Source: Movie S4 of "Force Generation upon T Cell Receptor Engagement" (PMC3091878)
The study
The authors bring single human primary CD4+ T cells into contact with a model antigen presenting cell, a 2.8 µm bead coated with antibodies against T cell surface receptors, and examine the cell's mechanical behaviour. The bead is attached to a red blood cell that acts as a soft spring of known stiffness (a biomembrane force probe).

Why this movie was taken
It illustrates and checks the "dynamic-probe protocol", in which the operator moves the right pipette along the horizontal axis during filming, aiming to keep the force on the bead close to zero. Pipette movements are therefore made by the operator. Single transmitted-light view, no fluorescence: T cell held by the left micropipette; bead and red blood cell held by the right one. The caption does not state the bead coating; it is probably anti-CD3, possibly with anti-CD18. One frame per second, 133 frames, about 2 min; no printed clock. Scale bar 5 µm.

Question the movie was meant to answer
What, if anything, does the T cell do after touching the bead, and do brief changes in the force on the bead affect it?

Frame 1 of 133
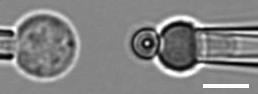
The resting CD4+ T cell has not yet touched its mock partner. It is a nearly smooth sphere about 6.5 µm across, with no visible protrusion toward the bead, and some 6 µm of medium separates the two. Its mottled interior is probably mostly nucleus, as in other resting lymphocytes, which have only a thin rim of cytoplasm. Beneath the membrane, an actomyosin cortex keeps such cells round, and folds and microvilli too fine to resolve here store spare membrane.

The antibody-coated bead stands in for an antigen presenting cell. If it carries anti-CD3, it should cluster T cell receptor complexes on contact; in other work this triggers Lck and ZAP-70 signalling, calcium release and actin remodelling, which builds the immunological synapse. Anti-CD18, if present, would also engage the integrin LFA-1.

The red blood cell serves only as a spring. Pipette suction tenses its membrane, and it has no cytoskeletal motor response of its own on this scale, so any stretching or flattening would report pull or push on the bead. It now sits rounded against the bead, the unloaded reference. The experiment asks whether receptor engagement makes the T cell generate force or change shape, and whether brief loads alter that.

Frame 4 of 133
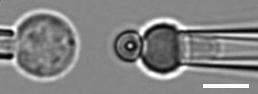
The T cell is still unstimulated and does not respond as the bead comes closer. Over these three seconds it stays round, its internal mottling barely changes, and it extends nothing toward the bead. This fits receptors that sense only bound ligand: antibodies fixed to a bead cannot engage the T cell receptor across medium, and about 4 µm still separates the two. A resting lymphocyte's microvilli, 0.3-0.5 µm in median length in other work [PMC10546894], could not bridge that gap either.

The approach is the operator's doing. Bead, red blood cell and pipette advance together by nearly 2 µm, with a slight sideways adjustment. The red blood cell keeps its rounded outline and its contact with the bead, so viscous drag at this speed is too weak to deform the spring visibly. Later stretching or flattening can therefore be read as force from the contact with the T cell, and this quiet period serves as the cell's own baseline.

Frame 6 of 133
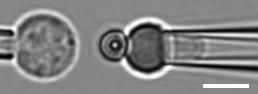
The T cell is still waiting, and nothing in it responds to the bead's approach. Its outline stays round and its internal mottling keeps the same pattern. The dark granule under the membrane facing the bead was already there before, so it is not a sign of polarisation toward the bead. With about 2.5 µm of medium still between them, the antibodies cannot reach any receptor, and the cortex probably remains in its resting state.

The operator closes the gap by about 1.2 µm in the first second and only 0.5 µm in the next, probably slowing for a gentle touch. The red blood cell keeps its length between pipette and bead throughout. That is expected: at these speeds, drag on a bead this size should be only hundredths of a piconewton, far too little to deform a spring of typical probe stiffness visibly. The T cell should therefore meet an essentially unloaded bead.

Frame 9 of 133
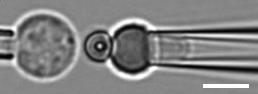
The T cell is still unstimulated, and its round outline and internal mottling hold as the bead closes to about 1 µm. The granule near the facing membrane shifts by only a fraction of a micrometre, which is probably jostling in the cytoplasm rather than directed transport. A cell that stays this quiet with the bead so near gives no sign of sensing it at a distance, as expected for receptors that need bound ligand.

The remaining gap is nearing the reach of the longest lymphocyte microvilli described in other work. Their tips, which are reported to be rich in T cell receptors, would probably be the first to meet the antibodies. Nothing suggests a tether yet, since the red blood cell keeps its length and bead and pipette advance together.

The operator moves about 0.4, 0.5 and then 0.7 µm per second, so the slowing I suggested earlier did not continue.

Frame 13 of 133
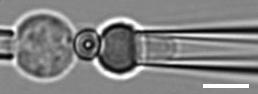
The T cell has now met the bead, and its first visible response is passive: it resists a light push. By the end of this interval the bead sits against the membrane, after a pause within a fraction of a micrometre of it. In the last second the pipette advances slightly farther than the bead, so the red blood cell shortens by roughly 0.2 µm. This small compression suggests that the T cell cortex is pushing back, at perhaps ten piconewtons if the spring has typical probe stiffness. It comes from a single frame and is close to the measurement limit.

The rest of the cell stays round, with no protrusion along the bead. The facing granule moves slightly inward, probably because the surface is locally pressed in.

If anti-CD3 is present, receptor engagement can now begin, probably at microvilli first. Signalling takes seconds or longer to remodel actin in other work, so a quiet cell at first touch does not mean that activation has failed.

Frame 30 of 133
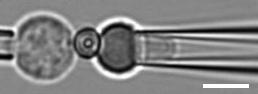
The T cell is in a latent phase: it keeps a round body and extends no resolvable protrusion through most of these 17 seconds of contact. The red blood cell keeps much the same shape while the pipette hardly moves, so the cell is not yet generating a sustained push or pull large enough to read. If the bead carries anti-CD3, receptors are probably clustering and signalling during this lag. In other work, actin remodelling follows such signalling after seconds to tens of seconds. Contact alone cannot show that bonds have formed, because nothing has pulled on it.

Between frames 27 and 30 the bead shifts by about 0.1 µm away from the T cell and slightly sideways, and its bright centre dims into a ring, so it has probably moved slightly in depth too. The facing granule follows outward. This may be the first active push from the cortex, but a small tilt or roll at the contact would look similar, so later frames must decide.

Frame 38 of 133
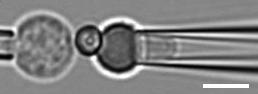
The T cell is probably starting to push at the contact, about 25 s after touch, although it still forms no distinct protrusion. The outward shift of the bead seen by frame 30 has neither reversed nor stopped. The bead moves another 0.15 µm or so away from the cell, while the pipette hardly moves, so the red blood cell is probably yielding slightly. The facing granule no longer follows outward but sits about 0.1 µm deeper, so the pale zone between it and the bead widens. That would fit cortical growth at the synapse, perhaps Arp2/3-driven actin polymerisation as known from other T cell contacts; actin is not visible here.

The bead also slides about 0.3 µm sideways, mostly after frame 35, and the granule shifts the same way as it blurs. Off-centre growth could cause this, but so could the bead rolling or the T cell turning slightly. The displacements are small, so a push is favoured but not established.

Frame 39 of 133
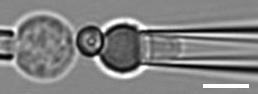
The T cell keeps its surface against the bead while the operator backs off the spring. The pipette withdraws by about 0.45 µm in this second, but the bead follows by only 0.15 to 0.2 µm, so the red blood cell lengthens by almost 0.3 µm. About 0.35 µm of shortening had built up since touch, so the step has removed most of a compressive load rather than applied a pull. Its timing also suggests that the operator saw the probe being pushed, which favours the active push I suggested.

The bead-facing edge of the T cell moves outward with the bead and leaves no visible gap, while the rest of the cell stays round. Bound antibodies could be holding the bead, but a cortex springing back or still growing outward would also keep the contact. Adhesion is therefore not yet proven. If the cell keeps pushing now that the load is low, simple elastic recoil becomes an unlikely explanation.

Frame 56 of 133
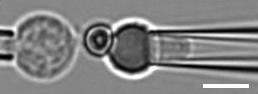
The T cell now extends a protrusion toward the bead while the operator keeps the load low. Over 17 s the bead is displaced by roughly 0.95 µm, about 55 nm per second. The pipette withdraws about as far, so the red blood cell ends near its unloaded length. This exceeds the earlier compression, which makes elastic recoil an unlikely cause.

The load is not always a push. Until frame 48 the spring is close to unloaded, but a withdrawal at frame 49 leaves it about 0.2 µm stretched. In frames 50-56 the bead keeps moving away from the cell, and the stretch fades as it does. Holding the bead against this light pull suggests adhesion, and growth or slow drawing-out of a passive tether would both fit these seconds. The push seen before frame 39, against a compressed spring, still favours growth.

The contact side of the cell tapers to a point, and faint, organelle-poor material bridges the widening space to the bead, while the rest of the cell stays round. Localised actin polymerisation downstream of receptor signalling is probably driving this, perhaps supplied with membrane from unfolded microvilli. The bead's defocus suggests it is also being displaced in depth, so the true growth may be slightly larger.

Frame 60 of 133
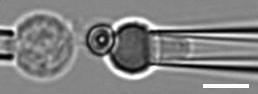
The T cell is now pushing: its protrusion advances against a still pipette and passes from a nearly unloaded spring into compression. From frame 57 to 60 the bead moves steadily away from the cell at roughly 60 nm per second, about 0.2 µm in all, and the red blood cell ends about 0.1 µm shorter and slightly wider than when unloaded. Relaxation of a stretched tether could return the spring to its resting length but could not compress it, so active growth is the better explanation. The bead's centre brightens, so part of the shift may still be tilt or movement in depth.

The pointed base of the protrusion flattens back toward the body, leaving a broader, pale bridge a little over 1 µm long. A thin tether under pull should keep or sharpen its cone, so this too fits an actin-filled, organelle-free protrusion, although the slight turn and defocus of the cell could also hide a cone.

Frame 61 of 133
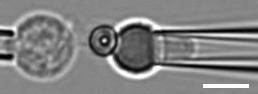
The T cell's protrusion stays extended as the operator unloads the bead again, and the body behind it keeps its round shape. The pipette withdraws about 0.45 µm in this second and the bead follows by roughly 0.3 µm, so the red blood cell lengthens by about 0.15 µm. That returns it almost exactly to its unloaded length, so the step has removed the push built up just before and has not left a measurable pull.

The faint, organelle-poor bridge now spans roughly 1.5 µm. The bead moves several times faster than its earlier average of about 50 nm per second. This jump is therefore probably mostly passive: elastic recoil or stretch of the protrusion as the load changes, rather than a burst of actin polymerisation. It cannot itself settle whether growth is continuing. Advance while the pipette holds still would be the better test.

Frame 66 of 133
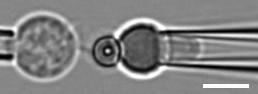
The T cell's protrusion advances a little further against the spring, swings the bead or lets it swing, and then comes under a light pull. From frame 61 to 63 the bead moves about 0.2 µm farther from the cell, twice as far as the pipette, and the red blood cell shortens by about 0.1 µm. The simultaneous sideways swing makes this a weak test of pushing.

The operator then withdraws about 0.5 µm between frames 63 and 66; the bead follows by only about 0.15 µm. The red blood cell ends roughly 0.2 µm longer than when unloaded, so the small push has been replaced by light tension, and the protrusion holds.

The bead also travels almost 1.2 µm sideways, fastest between frames 63 and 64, and ends slightly beyond the probe axis. The protrusion, now resolved as a thin, slanting strand nearly 2 µm long, stays attached. It may be bending through off-centre actin growth, or pivoting as the spring re-centres. The body's mottling changes around frame 65, probably because it turned or shifted in depth.

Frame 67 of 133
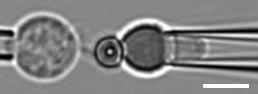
The T cell's protrusion is now clearly being pulled, and it holds. The operator withdraws the pipette by about 0.55 µm in this second, right after the previous withdrawal, but the bead follows by only about 0.25 µm. The red blood cell lengthens by a further 0.3 µm and narrows, as a stretched spring should. It is now about 0.5 µm longer than before contact, so the link carries real tension; at 50 pN per µm this would be some 25 pN, but the spring stiffness is not given and such probes can be set over a very wide range [PMC10744658].

A bead pulled this way and not released must be bonded to the cell, probably by bead antibodies holding T cell receptors. This is the first good evidence of adhesion. The strand now spans about 2 µm, but this fast gain is probably passive extension of its membrane and actin, not growth. The T cell body stays round, so the pull is too weak to deform it visibly. Whether the protrusion now grows on, creeps or retracts should show its response to load.

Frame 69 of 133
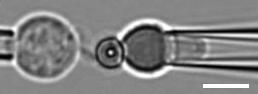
The T cell's protrusion keeps lengthening under tension and does not recoil. The pipette moves only about 0.05 µm in these two seconds, yet the bead moves about 0.1 µm farther from the cell, roughly 45 nm per second and close to the earlier average rate. The red blood cell stays about 0.5 µm stretched, so the pull has eased only slightly. Because the load now acts in the direction of growth, actin polymerisation at the contact and slow creep of a tensed membrane and actin strand would look the same here.

The strand stays attached, spans about 2 µm and slants more as the bead drifts another 0.1 µm sideways. It also stands out more clearly, perhaps because it is thickening, although a small focus change could do this. The body stays round, so the brief load has neither broken the link nor made the cell visibly retract.

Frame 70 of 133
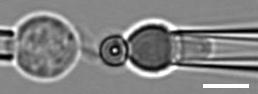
The T cell's protrusion is stretched again by the operator and holds. The pipette withdraws about 0.6 µm in this second but the bead follows by only about 0.45 µm, so the red blood cell lengthens by roughly 0.16 µm. Added to the stretch already there, this leaves it about 0.65 µm longer than before contact and visibly narrower, so the link carries more tension than at frame 67.

The bead also swings about 0.2 µm back toward the probe axis, reversing its recent drift, as expected if tension straightens the chain from cell to spring. The strand, still slanting, now spans about 2.5 µm. Its gain is some tenfold faster than the average growth rate, so it is probably mostly passive extension of membrane and actin.

The T cell body and its facing granule barely shift, so the compliance lies mainly in the protrusion. Whether the cell responds to this second load can only be judged while the pipette rests.

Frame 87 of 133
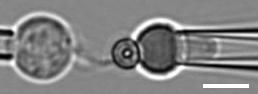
The T cell's process lengthens and broadens as the pull on it dies away, so the second load has neither stopped nor detached it. While the pipette rests after frame 70, the bead moves roughly 0.55 µm farther from the cell in eight seconds, fastest at first. After a withdrawal of about 0.5 µm at frame 79, it advances another 0.4 µm against a nearly still pipette. The red blood cell starts about 0.65 µm stretched and is back at its unloaded length by frame 87. For most of this interval the spring therefore pulls on the process rather than resisting it, and the quick early advance probably includes creep under tension.

Growth is still likely. The process nearly doubles to about 4 µm and broadens with faint side strands instead of thinning, as a drawn-out tether would. By frame 87, with the spring unloaded, it bows along its length, so it is now longer than the gap it spans. Actin polymerisation probably drives this, though actin is not visible.

The body's facing edge recedes by about 0.2 µm as the pull fades. The body moves back toward its holding pipette and stays round, so little of the new length comes from it.

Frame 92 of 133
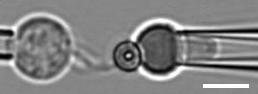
The T cell's process now begins to push: the spring passes from unloaded into slight compression, and the growth goes more into bending than into moving the bead straight away. With the pipette still for these five seconds, the bead moves only about 0.15 µm farther from the cell, near 30 nm per second and slower than before, and about 0.3 µm sideways, off the probe axis. The red blood cell ends shorter by at most 0.1 µm and slightly wider, since tilting of the bead explains part of the retreat.

The bow deepens and the strands near the body become more distinct, so the process is probably longer along its contour than its span, although focus could contribute. This fits a slender process buckling: a lone 4 µm actin filament would bend at hundredths of a piconewton, so one that can compress the spring probably contains a bundle or network.

The T cell body stays round, and its facing edge recedes only slightly further, so it supplies little of this length. This small, brief compression has not made the cell retract.

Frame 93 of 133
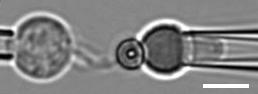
The T cell's process stays extended and bowed as the operator turns a slight push into a light pull. In this second the pipette withdraws about 0.65 µm and the bead follows by only 0.3 µm, so the red blood cell lengthens by roughly 0.3 µm and loses its flattening. Only about 0.1 µm of shortening had built up, so the spring is now about 0.2 µm longer than when unloaded.

The bead also swings about 0.2 µm back toward the probe axis, nearly undoing its recent sideways drift. That drift was therefore probably mostly a reversible tilt under compression, not steering by the cell.

The process now spans about 4.6 µm, but this quick gain is too fast for the earlier growth rate and is probably elastic. The link holds again, though the visible strands remain curved. They may be folds or edges of a wider structure, with the tension carried elsewhere in it. The T cell body and its facing granule do not visibly respond.

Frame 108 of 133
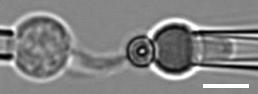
The T cell's process keeps lengthening at its earlier pace, so the slowing seen by frame 92 was temporary. With the pipette nearly still, the bead advances about 0.25 µm from frame 93 to 98 and 0.35 µm from frame 101 to 107, 45-60 nm per second. Between these phases the operator withdraws about 0.7 µm; the bead follows by roughly 0.45 µm. After each withdrawal the red blood cell is 0.2-0.3 µm stretched, and each advance brings it back toward its unloaded length without compressing it measurably. The force on the bead is therefore a light pull that fades, much as a zero-force protocol intends, and these advances alone cannot separate growth from creep.

The process now spans almost 6 µm, nearly a T cell diameter. After the withdrawal, the separate oblique strands give way to a broader, bowed process with a fainter strand alongside. Bundling or thickening is likely, though rotation or focus could merge them. A broadening, lasting bow argues against a taut tether, and continuing actin assembly is probably the driver. The faster advance may reflect the change from push to pull, but one episode cannot prove force sensitivity.

The body's facing edge recedes only about 0.1 µm, so most of the new length comes from the process.

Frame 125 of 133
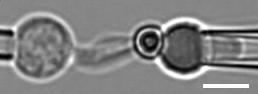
The T cell's process keeps lengthening, but it increasingly tilts the bead. From frame 108 to 115 the bead advances about 0.3 µm, near 40 nm per second, while the pipette moves less, and the spring is close to unloaded. The operator withdraws about 0.3 µm at frame 116 and 0.4 µm at frame 123. The first stretch fades within two or three seconds. After the second, the red blood cell ends about 0.2 µm longer than when unloaded, so the bead is lightly pulled, not pushed, at the end of this interval.

Between frames 117 and 122 the bead swings about 1 µm sideways with the pipette nearly still, and its advance away from the cell nearly stops after frame 118. It crosses the probe axis and stays off it after the second withdrawal. Simple re-centring should have stopped at the axis, so uneven growth or bending of the process probably tipped it. The bead also defocuses, so movement in depth may hide some growth.

The process changes from one kinked band to distinct strands flanking paler material. This weakens my suggestion of lasting bundling: it may be a folded sheet or loose bundles, viewed differently as it turns. The body stays round, with no sign of retraction.

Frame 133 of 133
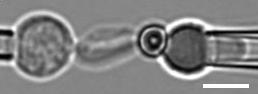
The T cell's process is still lengthening as the movie ends, and it is widening too. A withdrawal of about 0.35 µm at frame 128 leaves the red blood cell about 0.4 µm stretched; the pipette then stays nearly still. The bead advances roughly 0.25 µm in five seconds, about 45 nm per second, and part of the stretch fades, but the spring is still longer than when unloaded at the last frame. The link is therefore under a light pull here, and this advance could be growth, creep under tension or both. The bead's brightening centre also shows some movement in depth.

The process spans almost 7 µm, roughly a cell diameter. One flank bows gradually outward, making a leaf shape with a narrow neck at the round body. A passive tether under pull should narrow, so widening points to growth, and the shape fits a folded sheet or flattened tube better than bundled strands. Rotation or buckling could contribute. Actin assembly beneath spare membrane probably drives it.

Some two minutes after contact, the cell has not drawn the bead back or retracted. Brief loads stretched or tilted the process without stopping its extension, but subtler force sensitivity remains possible. Without an uncoated-bead control, this movie cannot prove that receptor engagement triggered growth.

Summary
The T cell meets antibodies fixed on a bead, and a red blood cell spring reports force along the probe axis. The cell stays round and quiet until touch near frame 13 (about 12 s), then shows little response for some 15-25 s. If the coating is anti-CD3, receptor clustering and signalling probably fill this lag. The bead is pushed into the spring between frames 28 and 38, and a visible organelle-poor protrusion forms by frame 56. It spans about 4 µm by frame 87 and almost 7 µm by frame 133 (132 s). Between operator steps the bead mostly moves away from the cell at 30-65 nm per second. The spring is compressed at frames 13-38, about 60 and 90-92; for much of frames 65-86 and 93-133 it is slightly stretched, so the bead is then lightly pulled. Localised actin assembly under spare membrane probably drives the growth, although actin is not visible here. The process bows from about frame 87 and ends as a leaf on a narrow neck. The body stays round and never visibly retracts.

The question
The T cell extends a process toward the bead for over a minute. Pushing is shown where the spring shortens beyond its unloaded length against a nearly still pipette (frames 28-36, 57-60 and, weakly, 87-92). Elsewhere the advance only relaxes a stretch left by the operator, so creep could contribute; broadening and bowing of the process still favour growth. The effect of brief force changes is answered only partly. Operator steps (frames 39, 49, 61, 65-67, 70, 79, 93, 99-101, 116, 123, 128) stretch or swing the process, some into tension, but it neither detaches nor retracts. The pace shows no clear relation to load. It is fastest just after the strongest pull and slow while the process buckles or the bead swings, so finer force sensitivity remains possible. Force was near but not at zero, with deflections from about 0.4 µm of compression to 0.65 µm of stretch. No uncoated bead is shown. In related movies from the same study, a LifeAct-expressing T cell on an anti-CD3 bead gathers actin at the contact before extending an actin-rich process, whereas one on an anti-CD18 bead extends none over about 5 min. This supports receptor-triggered growth, with one cell each.

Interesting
1. The process becomes a broad leaf, about 4 µm wide, joined to the body by a narrow neck (frame 133). It could be a folded sheet or flattened tube with a ring-like growth zone at the contact. I am moderately sure of the shape, less of its cause. LifeAct and membrane imaging in three dimensions, with Arp2/3 or formin inhibitors, would test it.

2. The process adds perhaps 40 µm² of membrane, between a quarter and a third of a smooth sphere this size, while the body's radius falls by only about 3%. That is still some 8% of its volume, if focus drift is not to blame, so the body could supply a thin process with cytoplasm, and folds and microvilli could supply the membrane. Confidence is low to moderate. Electron microscopy, a membrane tension sensor, and blocking exocytosis would separate folds from vesicle delivery.

3. Growth starts only after a lag, then runs at a fairly steady pace. The lag could reflect signalling time, and the pace a limit on actin assembly. In the study's fura-2 movie of the same protocol, a process is already visible several seconds before calcium rises through the cell, so the start probably does not wait for a global calcium signal. Confidence is low from single cells. Lck inhibition, calcium buffering, and varied antibody density or spring stiffness would test this.

